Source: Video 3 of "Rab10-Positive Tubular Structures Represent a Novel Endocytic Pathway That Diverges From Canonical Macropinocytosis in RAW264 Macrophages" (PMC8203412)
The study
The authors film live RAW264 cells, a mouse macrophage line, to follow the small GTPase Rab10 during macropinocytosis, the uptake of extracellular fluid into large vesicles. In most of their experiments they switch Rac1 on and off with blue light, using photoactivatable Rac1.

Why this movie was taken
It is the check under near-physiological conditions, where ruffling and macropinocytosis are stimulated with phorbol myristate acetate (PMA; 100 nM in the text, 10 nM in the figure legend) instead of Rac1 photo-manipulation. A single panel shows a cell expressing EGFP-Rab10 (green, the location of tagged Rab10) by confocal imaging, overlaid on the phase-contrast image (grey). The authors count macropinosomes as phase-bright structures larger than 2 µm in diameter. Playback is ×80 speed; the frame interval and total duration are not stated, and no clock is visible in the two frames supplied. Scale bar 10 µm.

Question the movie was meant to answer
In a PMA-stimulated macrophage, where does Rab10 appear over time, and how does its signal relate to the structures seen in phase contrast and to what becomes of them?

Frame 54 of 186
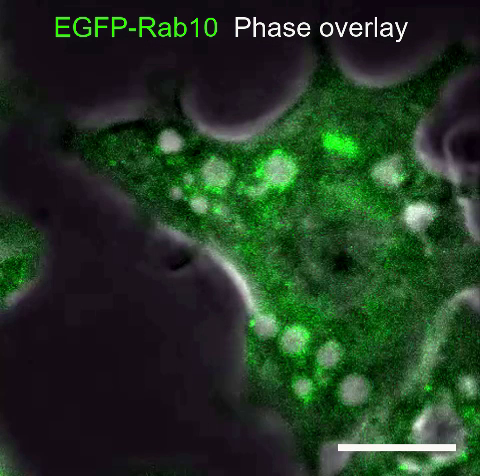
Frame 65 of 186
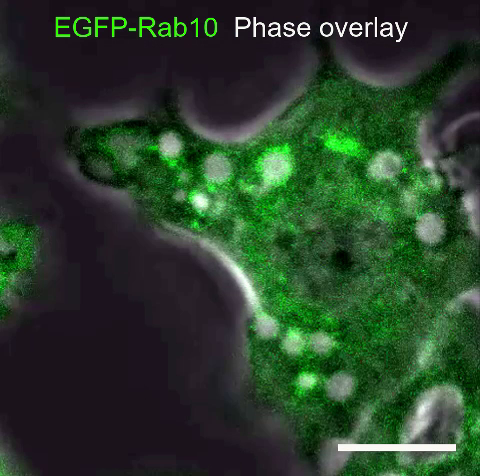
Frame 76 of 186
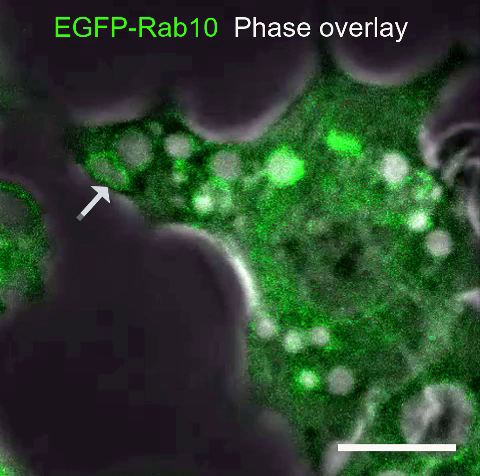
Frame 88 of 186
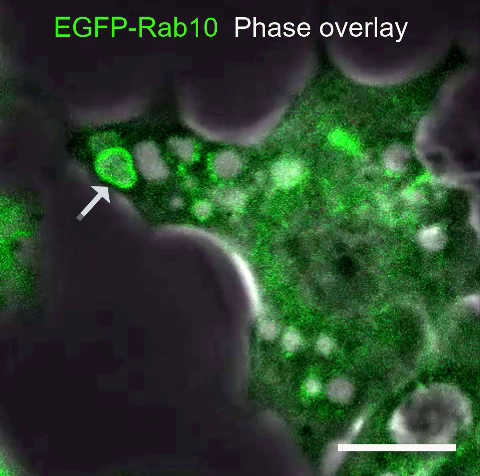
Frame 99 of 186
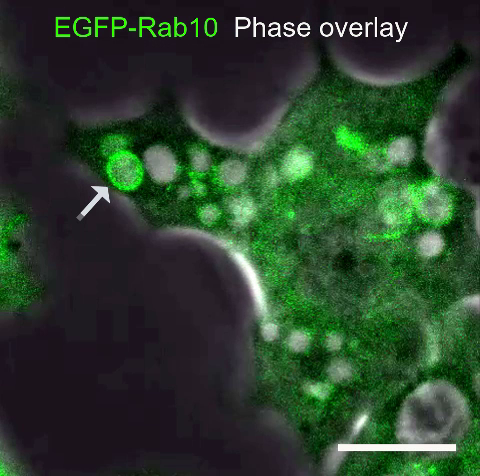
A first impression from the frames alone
One vacuole goes through repeated rounds of Rab10 loading, extension and Rab10 loss, and ends much smaller. Seen: it looks two-lobed at frame 43 and carries a pale curved tail on its lobe-side flank at about frames 48-65. It has a strong ring and a short tubule at frames 58-74 and has lost most Rab10 by frame 85. A ring and then a cap return at frames 121-137, a tubule extends and separates at frames 142-148, and a rim returns at about frames 163-169. It is clearly smaller by frames 181-185. Inference: Rab10 may act in pulses, each removing some membrane, so that a vacuole shrinks in instalments instead of following a one-way maturation sequence. A single Rab10-positive stage would not predict this recurrence.

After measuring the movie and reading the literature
Rab10's main "loss" fits a vacuole changing height
In one macrophage, a single fluid-filled vacuole gains Rab10 and twice grows a Rab10 projection, but its longest apparent loss of Rab10 fits the vacuole moving out of the thin confocal slice, while a smaller late fall in Rab10 looks real.

The tests that would settle this, a z-stack with a fluid or closure marker, do not exist here, and the area-step test came out against the claim. What follows concerns one vacuole in one cell.

The vacuole is real and can be tracked through all 50 distinct images. It begins phase-bright with no Rab10, gathers an uneven rim, and has a strong ring by frames 50-76. It sends out projections at about 65-76 and 140-148, and shrinks from about 2.6 to 1.9 um.

The first reader saw it lose Rab10 by frame 85 and reload. Green is a thin slice, while phase shows much greater depth. A vacuole that lost Rab10 within the slice should be a black hole without a ring, as it is at frames 1-9 and as the authors' Rab10-negative macropinosome is in Fig. 2. In all eight images at 84-110 the hole fills as well. The ring contracts clearly in the four images at 95-106 and then widens, although the phase disc hardly changes. This is what a sphere cut near its pole would give. In all four optical settings tried, varying height with constant membrane Rab10 explains the images better than varying Rab10 at constant height. Two neighbours do not follow its lumen signal. Vertical motion remains an inference; some neighbours changed a little and fine detail fell about 15%, so a shared focus change may contribute.

Not everything is height. Of 18 weak-ring images after frame 80, six still have a dark lumen. Among 22 matched in-slice images the ring averages 53 at 43-76, 37 at 114-136, reaches 50 at 140, and 27 at 148-170. So Rab10 does fall, perhaps after each projection. A return from about 33 to 50 rests on a few images. No matched image after loading is ring-free.

Loss of membrane in instalments is not supported. Area declines throughout; a free step barely improves a line and falls before the second projection. The two neighbours measured also shrink. Water and ion efflux is an established cause of macropinosome shrinkage, and departing tubules are proposed to reduce surface area; neither was tested here.

The source paper, the nearest known work, describes Rab10 tubules from a premacropinosome that disappears, and does not discuss this vacuole. Movie 2's closest example, one ring, ends by collapsing. What remains new is a single vacuole that loads Rab10, keeps it for minutes, projects twice and survives.

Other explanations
1) True Rab10 loss and reloading in rounds, each removing membrane (about 15%). For: 2 projections; in-slice ring 31-34 at most of 114-129, 49-50 at 136-140, then 29 at 148, and 34 again at 163-166. Against: no in-slice ring-free image after loading (0 of 22 matched images); area shows no preference for projection times. A free step barely beats a line (BIC 294.3 vs 296.3), at frame 136, before the second projection.
2) Vertical motion plus a partial loss after each projection without real reloading (about 40%, overlapping the best explanation). For: matched rings 53 to 37 across the first projection and 50 to 27 across the second; area about 659 to 557 px around frame 80. Against: n=2 events, and a similar or larger drop is seen at many nearby breakpoints.
3) Different vacuoles in turn (about 5%): the track is continuous, weakest at 178-185.
4) Whole-field focus drift or bleaching (about 10%): neighbours do not follow it, but see the neighbour changes listed above.
5) Docked Rab10 vesicles or fusion producing the uneven early rim (13-46): possible, untested.

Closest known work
Nearest: PMC8203412 (source, opened): several Rab10 tubules from one shrinking premacropinosome; differs because that body disappears, whereas this phase-bright vacuole is still present at the end.
PMC2576169 (opened, passages): SNX5 tubules leave macropinosomes and reduce surface area; other protein.
PMC9203271 (opened, passages): ion and water efflux shrinks macrophage macropinosomes and facilitates budding.
PMC8325962 (opened, parts): two-phase Phafin2 recruitment and JIP4 tubules on macropinosomes; not Rab10.
PMC2726762 (abstract only): transient Rab21 stage on RAW264 macropinosomes.
Liu et al. (LRRK2/Rab10 on macropinosomes) is known here only as cited by the source; not opened.
Left as new: one example of prolonged late Rab10 with two projections on a surviving phase-bright vacuole.

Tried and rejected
Rim and area tracking alone cannot separate Rab10 loss from height. My first reading, that nearly all weakening was focus, was narrowed: 6 of 18 weak-ring images are in the slice. Area-step test: no support for instalments. The two neighbours sampled also fell in area (left 643 to 514 px over frames 50-103; asterisk about 950 to 706, mainly after 151), so shrinkage is not unique. Phase bleed-through: bright halos give 14-18 green units against about 80-108 in most filled-lumen images. Searches found no report of Rab10 oscillation on macropinosomes.

